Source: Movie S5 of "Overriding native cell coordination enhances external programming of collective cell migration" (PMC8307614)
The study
The authors grow monolayers of primary mouse skin keratinocytes, tune cell–cell adhesion through the calcium level of the medium, and apply a direct-current electric field (electrotaxis) to ask how a tissue's own coordination interacts with an external migration cue.

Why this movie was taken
It tests the role of cell contractility in the response to the field. Three monolayers cultured in medium calcium (0.3 mM) are shown side by side: left, no inhibitor; middle, 20 µM blebbistatin; right, 20 µM Y-27632. Both drugs are used to disrupt contractility; they were added 1 h before stimulation and kept in during it. Images are greyscale phase contrast, with no fluorescent marker; dark areas outside the sheets are cell-free substrate. The first 1 h is a control without field, followed by 8 h at 2 V/cm along the horizontal axis; a red circle beside the clock marks field on. The electrodes are not labelled in the frames. 10 min per frame, 0 to 540 min. Scale bar 500 µm.

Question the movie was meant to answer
Does disrupting contractility change how the monolayer and its edges behave before and during electrical stimulation, and do the two inhibitors differ?

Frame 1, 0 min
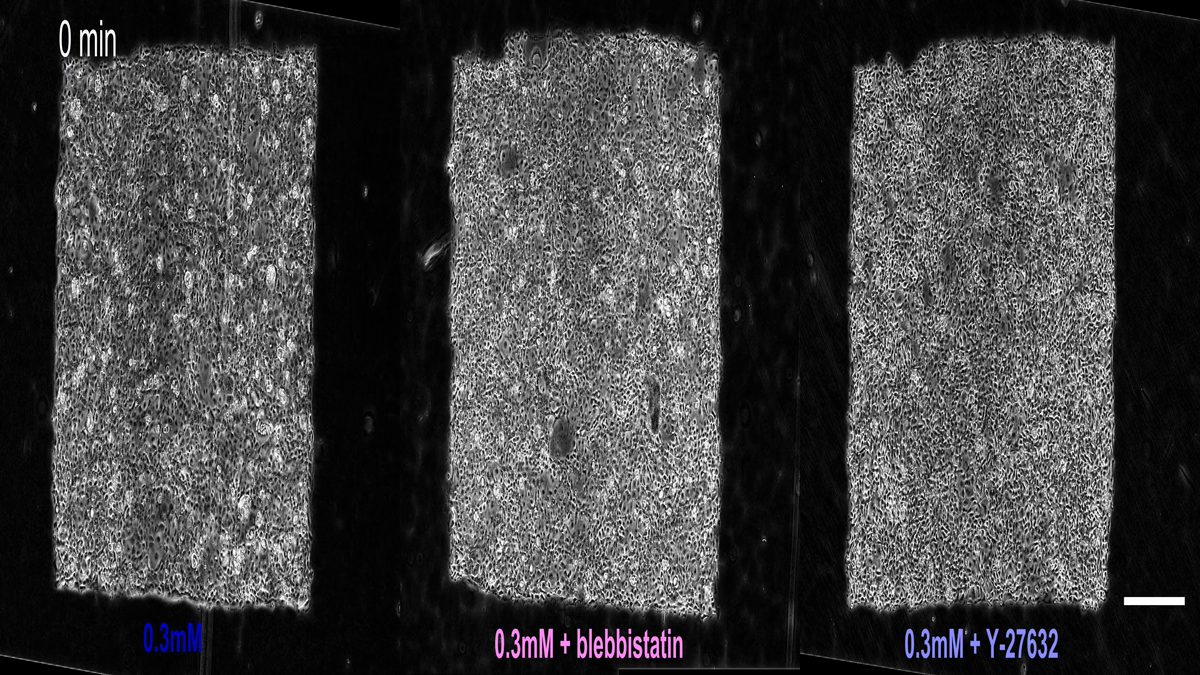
Each rectangle is a living sheet of mouse keratinocytes, whose cadherin junctions couple neighbouring cells through their actomyosin cytoskeletons. At 0.3 mM calcium these junctions should be of intermediate strength, so cells can pull on one another yet still exchange neighbours. Normally, cells at a free edge extend lamellipodia onto bare substrate, while myosin II contraction retracts cell rears, transmits tension and restrains the margin. A field adds a directional cue: in other work, keratinocytes polarise and crawl toward the cathode, so cells at one edge are told to advance and those at the opposite edge to turn inward. Blebbistatin blocks the myosin II motor directly; Y-27632 blocks ROCK upstream, lowering myosin activation but also altering actin turnover through LIMK–cofilin, so the two need not act alike.

No field is on yet, and all three sheets are confluent with nearly straight lateral margins, showing little outgrowth. The untreated sheet carries more bright, rounded cells or clusters, probably loosely attached or piled up, while the Y-27632 sheet looks most uniform and finely packed. The blebbistatin sheet contains a few smooth dark patches, possibly very flat cells or small gaps. With drug exposure only beginning, these differences may be culture variation, and one frame cannot separate the two.

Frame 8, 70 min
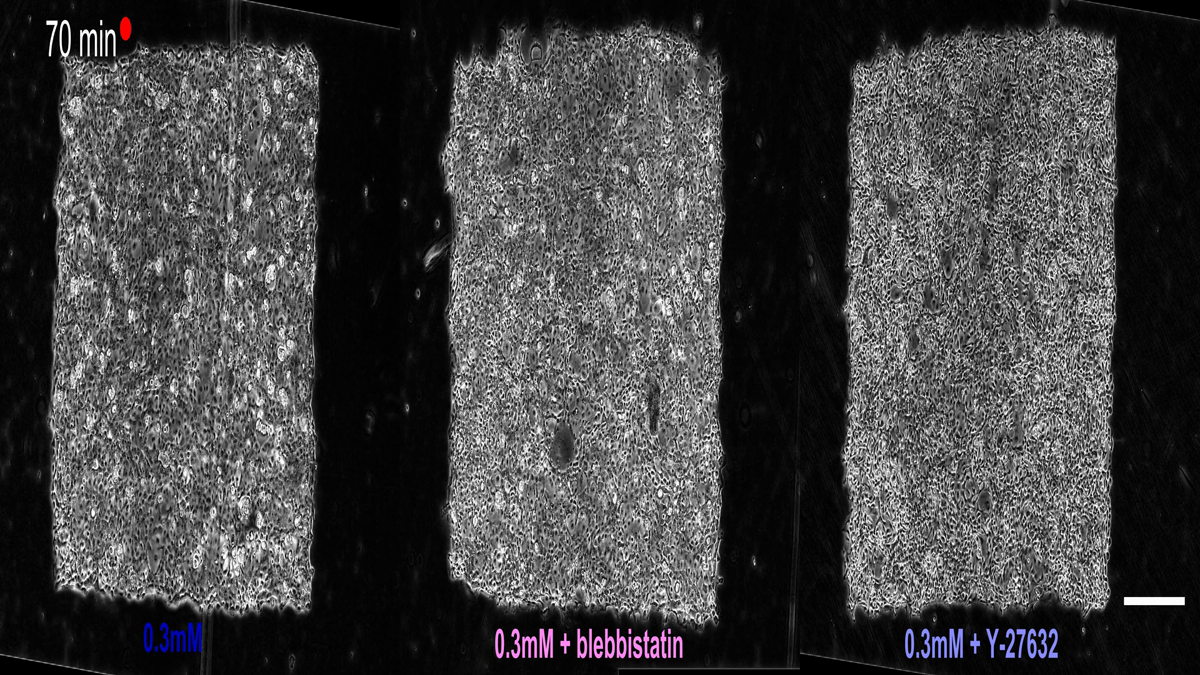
Through the field-free hour the sheets barely spread. Their lateral margins creep outward by only about 10–20 µm, roughly one cell width, and their interiors show no net flow, as expected of edge cells exploring bare substrate without a directional cue. The exception is one flank of the Y-27632 sheet, the side away from the blebbistatin sheet, which on average stays put and becomes scalloped instead. Lower tension along a margin could let individual edge cells protrude more freely, but the untreated edge also roughens, so the drug effect is still small.

Inside the Y-27632 sheet, several small dark patches appear by the later part of this hour. They remain greyer than bare substrate, so cells there have probably flattened and spread. The blebbistatin sheet's large oval patch keeps almost the same place and outline, so the interior around it is not flowing strongly.

The field has been on for only about 10 min and the interiors have hardly begun to move. The blebbistatin margin on the Y-27632 side has already lost about 10 µm of its small gain, a first hint that the two edges will behave differently.

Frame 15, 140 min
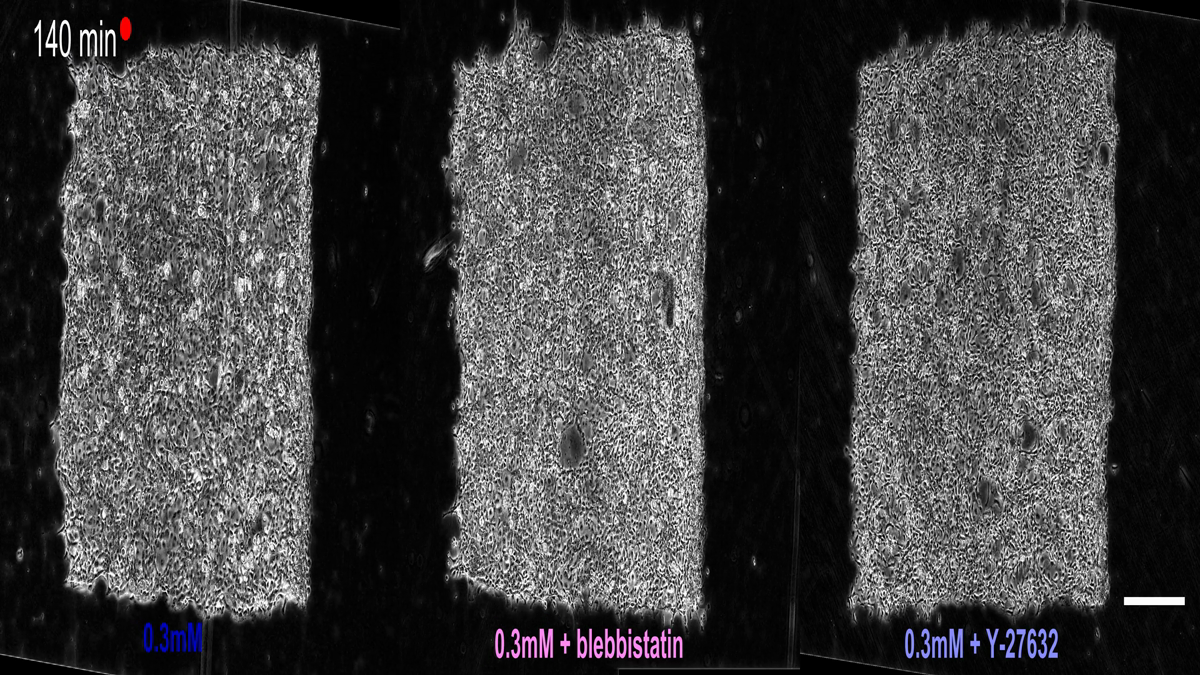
The field now imposes a direction. Interior cells in all three sheets start moving the same way within 10–20 min of its onset and settle at about 75–100 µm/h, fastest with Y-27632. The flank on the untreated side of the row turns inward by roughly 50–60 µm in each sheet, so the cathode is probably on the opposite side.

Yet the presumed leading edges do not advance. The untreated and Y-27632 edges slip back by about 15–25 µm, while the blebbistatin edge withdraws by about 140 µm and becomes a smoother, compact rim. Its followers are not towing it back, because they flow forward to within about 150 µm of it. The front rows themselves must be rounding, contracting or letting go. Field damage is a strong alternative: in the authors' dye movie of an undrugged sheet at this calcium level, the leading edge also draws back and its cells take up a membrane-damage dye within about an hour of field onset. Either way, 20 µM blebbistatin has not prevented this retraction.

Rounded bodies that drift past blebbistatin's trailing side begin to lodge along that margin. The narrow dark feature in this sheet slides many cell widths within 10 min while cells beneath stay put, so it is loose material, not a tissue gap.

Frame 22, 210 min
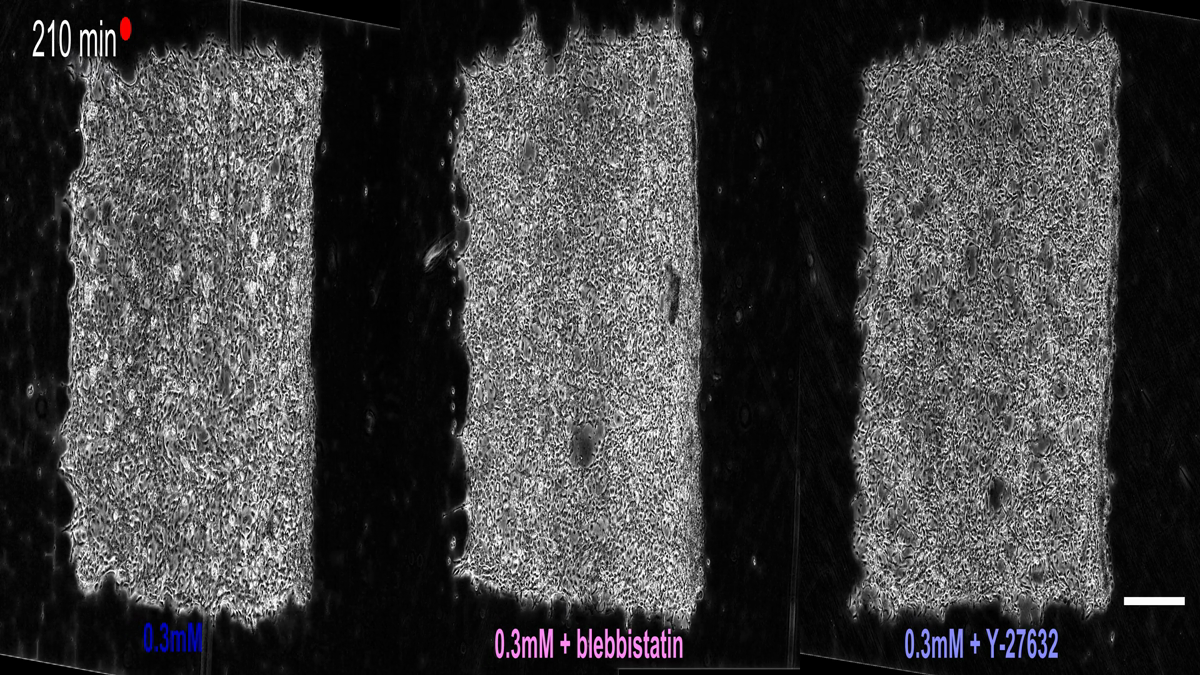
The field drives the interior of all three sheets toward the presumed cathode at near their top speeds, about 100 µm over this interval in the untreated sheet, 90 µm with blebbistatin and 110 µm with Y-27632. The trailing flanks follow by 50–60 µm. Since the interior outruns the rear, each sheet is being stretched behind its middle and compressed ahead of it.

The leading edges do not keep up. The untreated and Y-27632 fronts have stopped slipping and each regain only about 15 µm, so ROCK inhibition has not freed the front as a whole. Followers slow over the last 100–150 µm and are probably crowding there.

Blebbistatin leaves a sharper conflict: its bulk moves forward while the leading margin slips back another 35–40 µm, slower than before, with an almost motionless zone about 130 µm deep behind it. Directional crawling thus persists, and myosin II inhibition at this dose does not free the front. Behind the trailing flank, the rounded bodies that had lodged on the margin stay in place as the sheet moves away from them. They may be stuck floating cells as easily as cells lost from the sheet.

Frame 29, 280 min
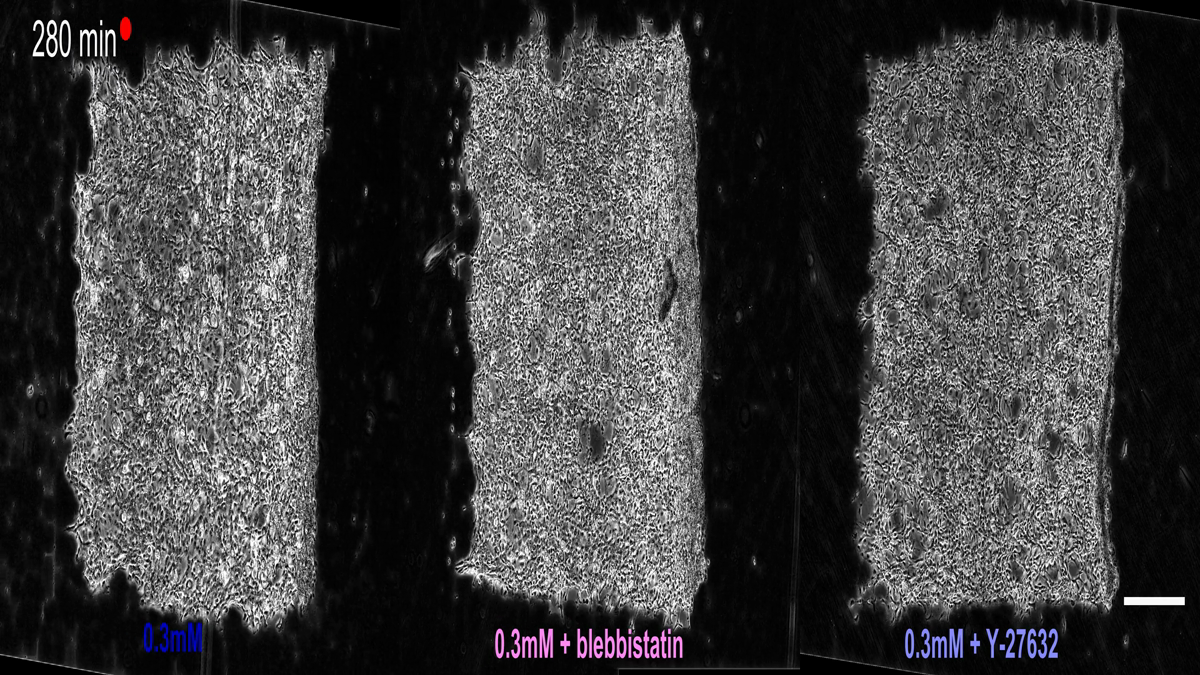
The field keeps pushing the cells forward, and the leading margins still lag far behind. In the untreated sheet, the interior advances roughly 85 µm and the trailing flank comes in about 55 µm, but the front creeps out by only about 25 µm. The brighter texture behind the front fits cells compacting or piling up there.

With blebbistatin, the trailing flank advances about 60 µm, widening the space between it and the rounded bodies on its old margin, and the interior moves forward about 70 µm. The leading margin stops retreating, but cells within roughly 150 µm of it no longer move either way, so the bulk is converging on a stalled front zone. Residual contractility, weak front adhesion or damaged edge cells could each contribute.

With Y-27632, the interior travels about 110 µm, while the front gains only about 20 µm, no more than the untreated one, and the trailing flank moves in by nearly 50 µm. A dark seam becomes distinct along much of the leading side, leaving a thin outer rim. The edge row is probably separating from its followers, as expected if ROCK loss weakens junctional tension, although injured edge cells or a very flat band could look similar.

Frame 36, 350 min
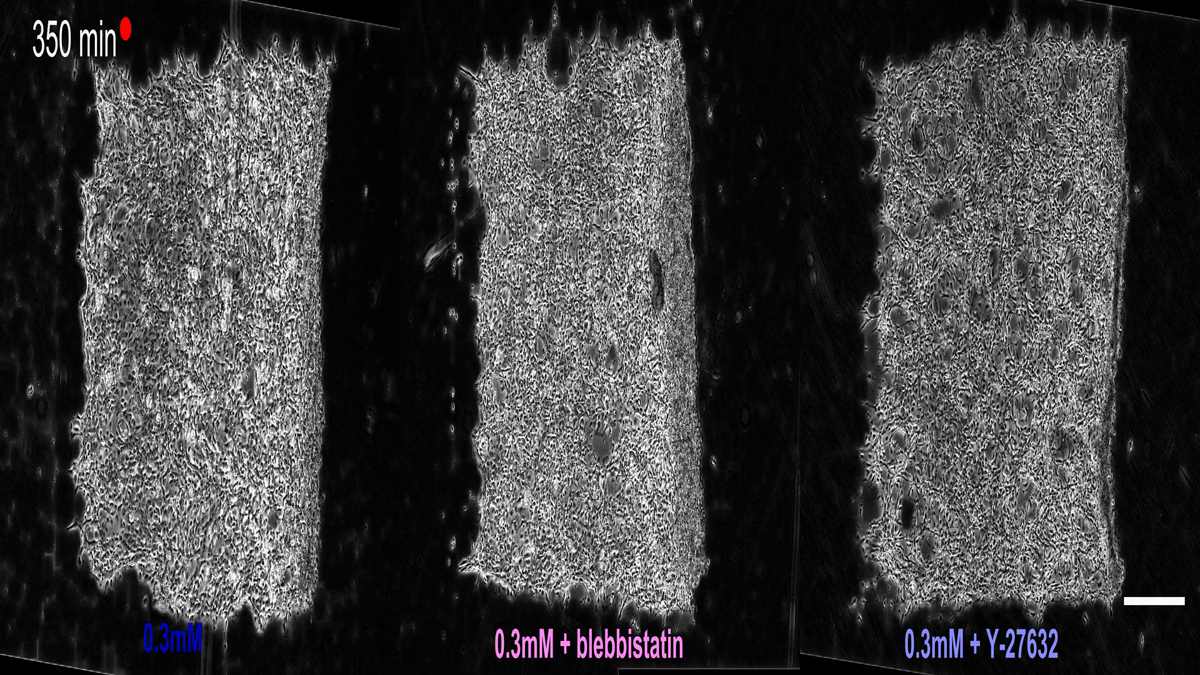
The field is still transporting all three sheets, but where the strain collects now separates the drugs. In the untreated sheet, the interior moves forward about 80 µm and the leading edge, already creeping, gains about 40 µm, so crowded cells behind it may be overcoming its resistance. A dark patch enlarges mid-sheet, probably spreading cells or a local thinning.

With blebbistatin, the bulk and the trailing flank advance roughly 55–60 µm, slower than before. The front zone now moves the other way: cells in the last 250 µm drift backward at about 15–25 µm/h, and the leading edge slips back by about 30 µm. The dark body lying over the inner border of this zone is carried backward too. Bulk and front therefore converge, probably building a compact band.

With Y-27632, the interior travels about 100 µm but the trailing flank only about 45 µm. Dark patches multiply near it, and one becomes dark enough to be a real hole. The untreated rear is stretched too but does not open, so weakened cohesion probably lets this sheet tear. At the front, the seam narrows along its upper half, while the outer rim advances about 30 µm.

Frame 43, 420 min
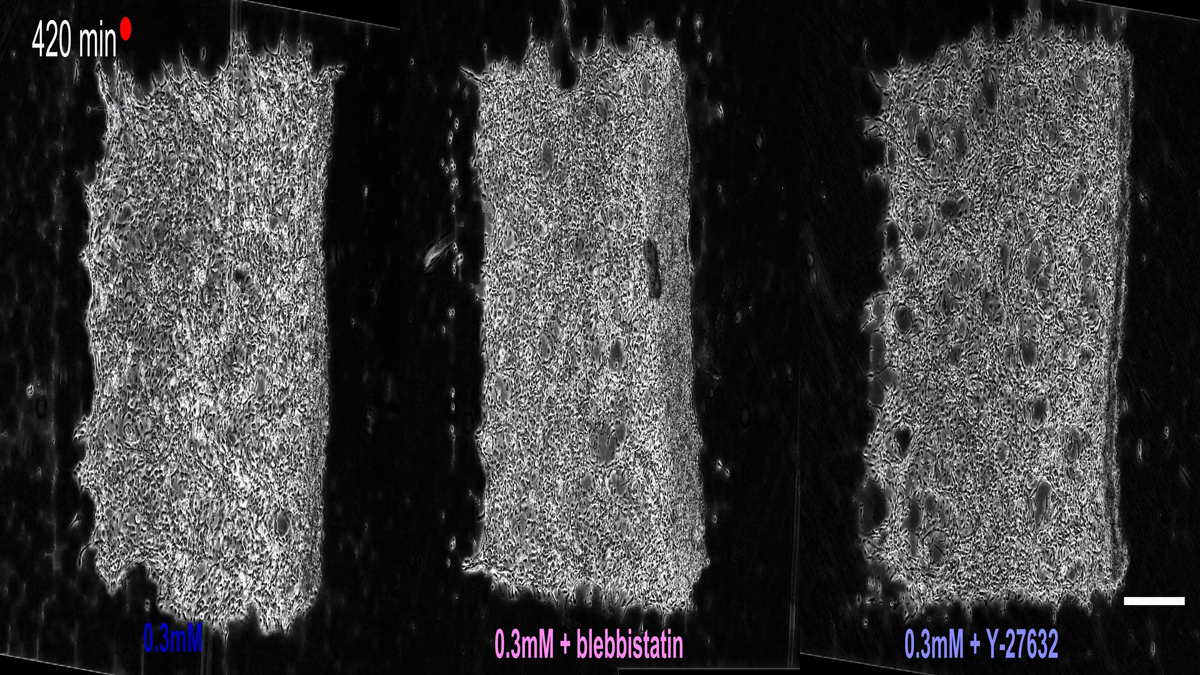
The untreated sheet moves more nearly as a unit, mainly because its interior slows while its front holds its pace. The interior advances about 70–75 µm, the trailing flank comes in by nearly 60 µm, and the leading edge gains another 35 µm. Crowded cells are probably pushing the front, or edge cells are regaining forward protrusion. A small mid-sheet patch darkens, probably as flat cells spread there.

The blebbistatin sheet keeps slowing: its interior and trailing flank advance about 40 µm, and its front slips back by nearly 20 µm. The zone that does not follow the bulk now reaches about 330 µm behind the edge and still drifts backward at about 15 µm/h. The spreading of this zone, not just crowding at the edge, is probably what holds back the bulk.

The ROCK-inhibited sheet keeps flowing, its interior moving about 90 µm while the front gains about 25 µm and its seam thins further. The rear advances only about half as far, and a grey patch there becomes a dark, bright-rimmed hole. The earlier hole becomes less dark, probably as flat cells spread across it, so tearing and resealing may coexist.

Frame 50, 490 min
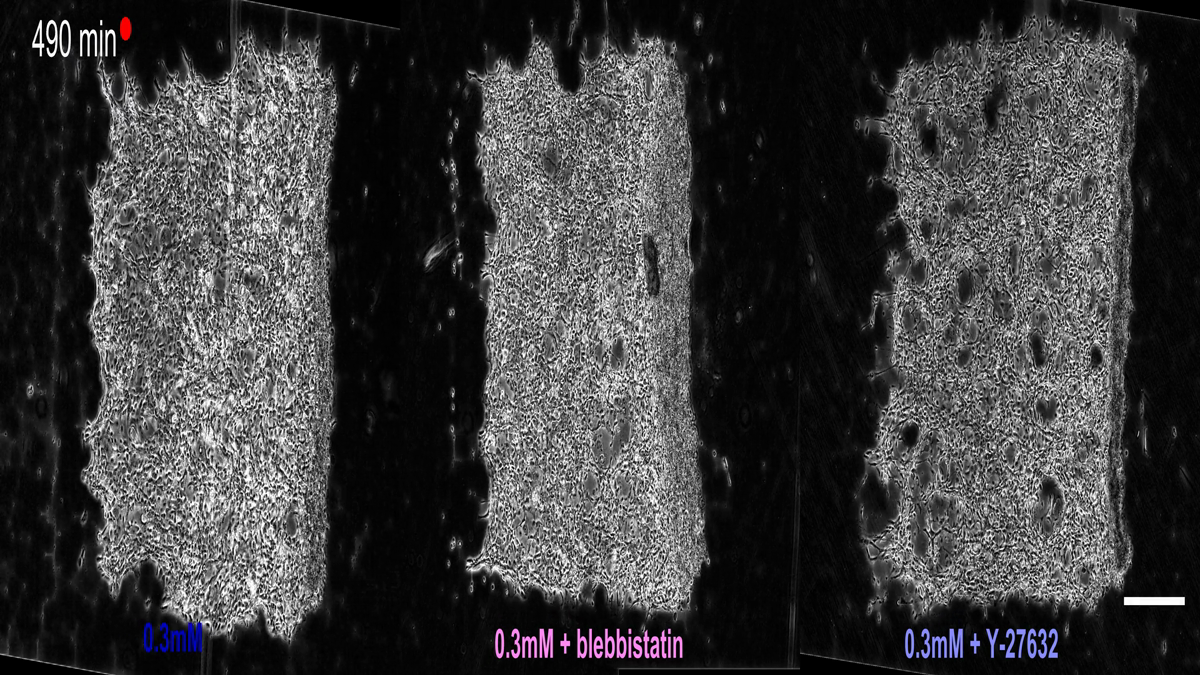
The untreated sheet keeps moving nearly as a unit: its interior travels about 65–70 µm, while the leading edge and the trailing flank each shift roughly 40–45 µm. The front has now advanced over several intervals, so its yielding is sustained.

The blebbistatin sheet slows further but has not stopped: its bulk and trailing flank still advance 30–35 µm. Its front stays put, and the broad zone behind it has nearly ended its backward drift. Cells in that zone now change little from one frame to the next, as expected if they are jammed, injured or dead, and they may be blocking their followers. Fading drug effects could also slow the sheet.

The ROCK-inhibited sheet still flows fastest, with its interior moving nearly 80 µm while the front gains about 40 µm, matching the untreated edge. Parts of the rear stay behind, stretched into ragged strands around a widening cavity. Several grey patches farther forward also darken and gain sharp rims, so very thin regions are probably opening into holes across the sheet. Opening now appears to outpace resealing, consistent with weakened cohesion under stretch, not with lost directional crawling.

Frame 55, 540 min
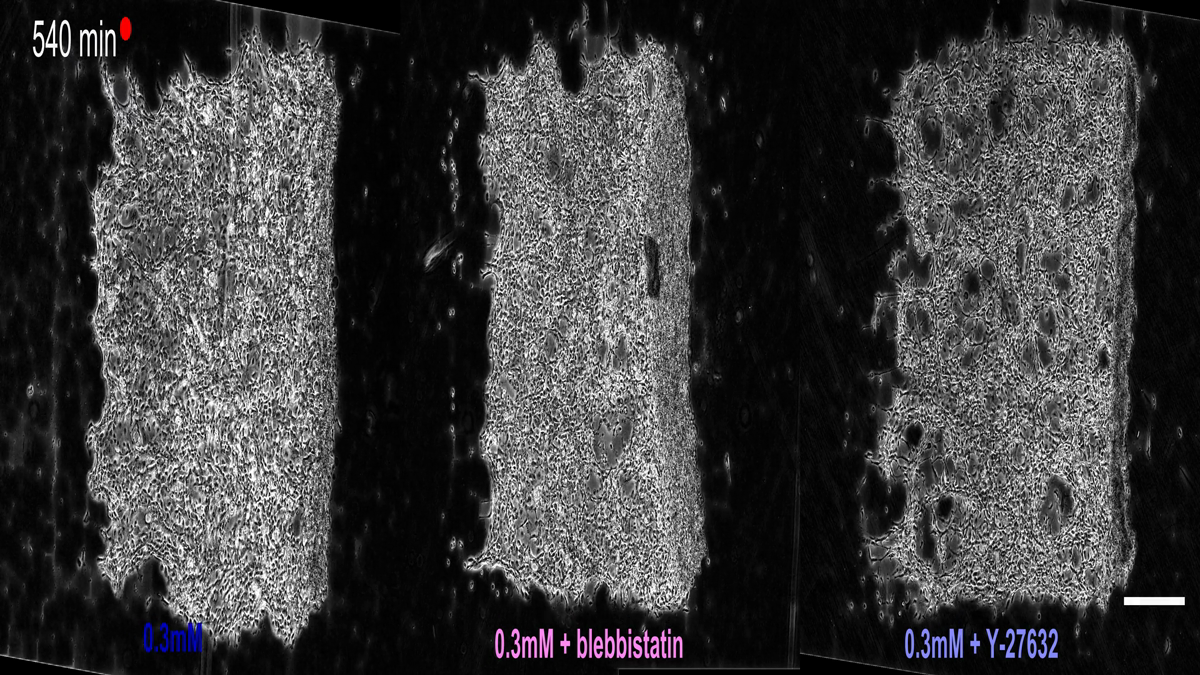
The ROCK-inhibited sheet is now tearing and resealing in different places. Toward the front, several dark holes shrink or turn grey, probably as flat cells spread across them, while near the lagging rear corner grey patches darken into new holes beside the persistent cavity. Its interior still travels about 55 µm and its front gains about 30 µm.

The untreated sheet continues its forward shift without such holes, its interior moving about 40 µm and its leading edge gaining about 30 µm. The blebbistatin sheet is slowest: its bulk creeps about 20 µm, while the front and the zone behind it hardly move or change.

Over the whole run, neither drug abolished field-directed transport. With Y-27632 the interior flowed fastest and kept its speed longest, yet the front advanced no earlier and no farther than the untreated one, and cohesion weakened. Blebbistatin left a retracted front and an immobile zone that held up the bulk. The drugs' different targets could explain this, but one sheet per condition cannot exclude culture, dose or toxic effects.

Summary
Keratinocytes crawl individually, while cadherin junctions and actomyosin tension make each cell's movement depend on its neighbours. A field sets the direction, but sheet motion also depends on whether the edges can comply.

During the field-free hour (0–60 min), the margins crept outward by at most 10–20 µm without interior flow. Within 10–20 min of field onset, all three interiors moved toward the presumed cathode, and the trailing flanks followed.

- Untreated: The leading edge slipped back about 25 µm by 140 min, crept forward until 280 min, then advanced at 30–35 µm/h, ending about 180 µm beyond its start. The interior travelled about 520 µm.
- Blebbistatin: The leading edge retracted about 130 µm by 140 min and 220 µm overall. The interior travelled about 400 µm, slowing from 80 to about 25 µm/h, and the sheet narrowed by about a quarter.
- Y-27632: The interior was fastest, near 100 µm/h early and still 65 µm/h at the end (about 640 µm in all). The leading edge followed nearly the untreated course, ending about 140 µm ahead. A seam set off an outer rim by 280 min, and holes developed mainly toward the rear from 350 min.

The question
The movie answers this partly. Before stimulation, drug effects were small: all sheets spread slightly, with a little more scalloping under Y-27632.

During stimulation the inhibitors clearly differed. Neither abolished directed transport. With blebbistatin the leading edge retracted (70–140 min) and did not recover. With Y-27632 the edge advanced neither earlier nor farther than the untreated one. What changed was a faster, longer-lasting interior flow and a loss of integrity (350–540 min). The authors' other undrugged sheet at 0.3 mM calcium shows the same course (about 30 µm back by 140 min, 115 µm forward by 540 min), so the Y-27632 edge lies within the untreated range. It falls far short of their 0.05 mM sheet, which gained about 520 µm, so ROCK inhibition did not simply mimic weak adhesion. "Less contractility" therefore does not predict one outcome. ROCK's other targets or incomplete myosin inhibition could explain the difference. With one sheet per condition and no measure of contractility, culture, dose and toxicity effects remain possible.

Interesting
1. A spreading immobile front zone under blebbistatin. The zone that does not follow the bulk deepens from about 130 µm (210 min) to 330 µm (420 min), drifts backward at 15–20 µm/h from 280 to 420 min, then hardly changes. These cells may be jammed, polarised in reverse, or injured. Injury is plausible because the authors' dye movie shows an undrugged 0.3 mM edge retracting about 125 µm in the first two hours as its cells take up EthD-1. I am sure of the zone, less sure of its cause. EthD-1 with each drug, nuclear tracking and traction maps would test this.

2. Fingers on the field-parallel edges. By 280–540 min, projections are long on the untreated and blebbistatin sheets and shorter with Y-27632. The authors' field-off sheets grow short ones too, so spreading into free space probably starts them without a field. Whether the field lengthens them is a guess. Replicates with actin and leader-cell markers would test this.

3. Rounded bodies along blebbistatin's original trailing margin (from about 120 min). Similar bodies drift in the medium there from 70 min and lodge on the margin, and they stay put when the sheet leaves. They are therefore probably trapped loose cells, although some could be cells stranded by poor rear detachment. Membrane and viability dyes, paxillin imaging and drug washout would distinguish these.

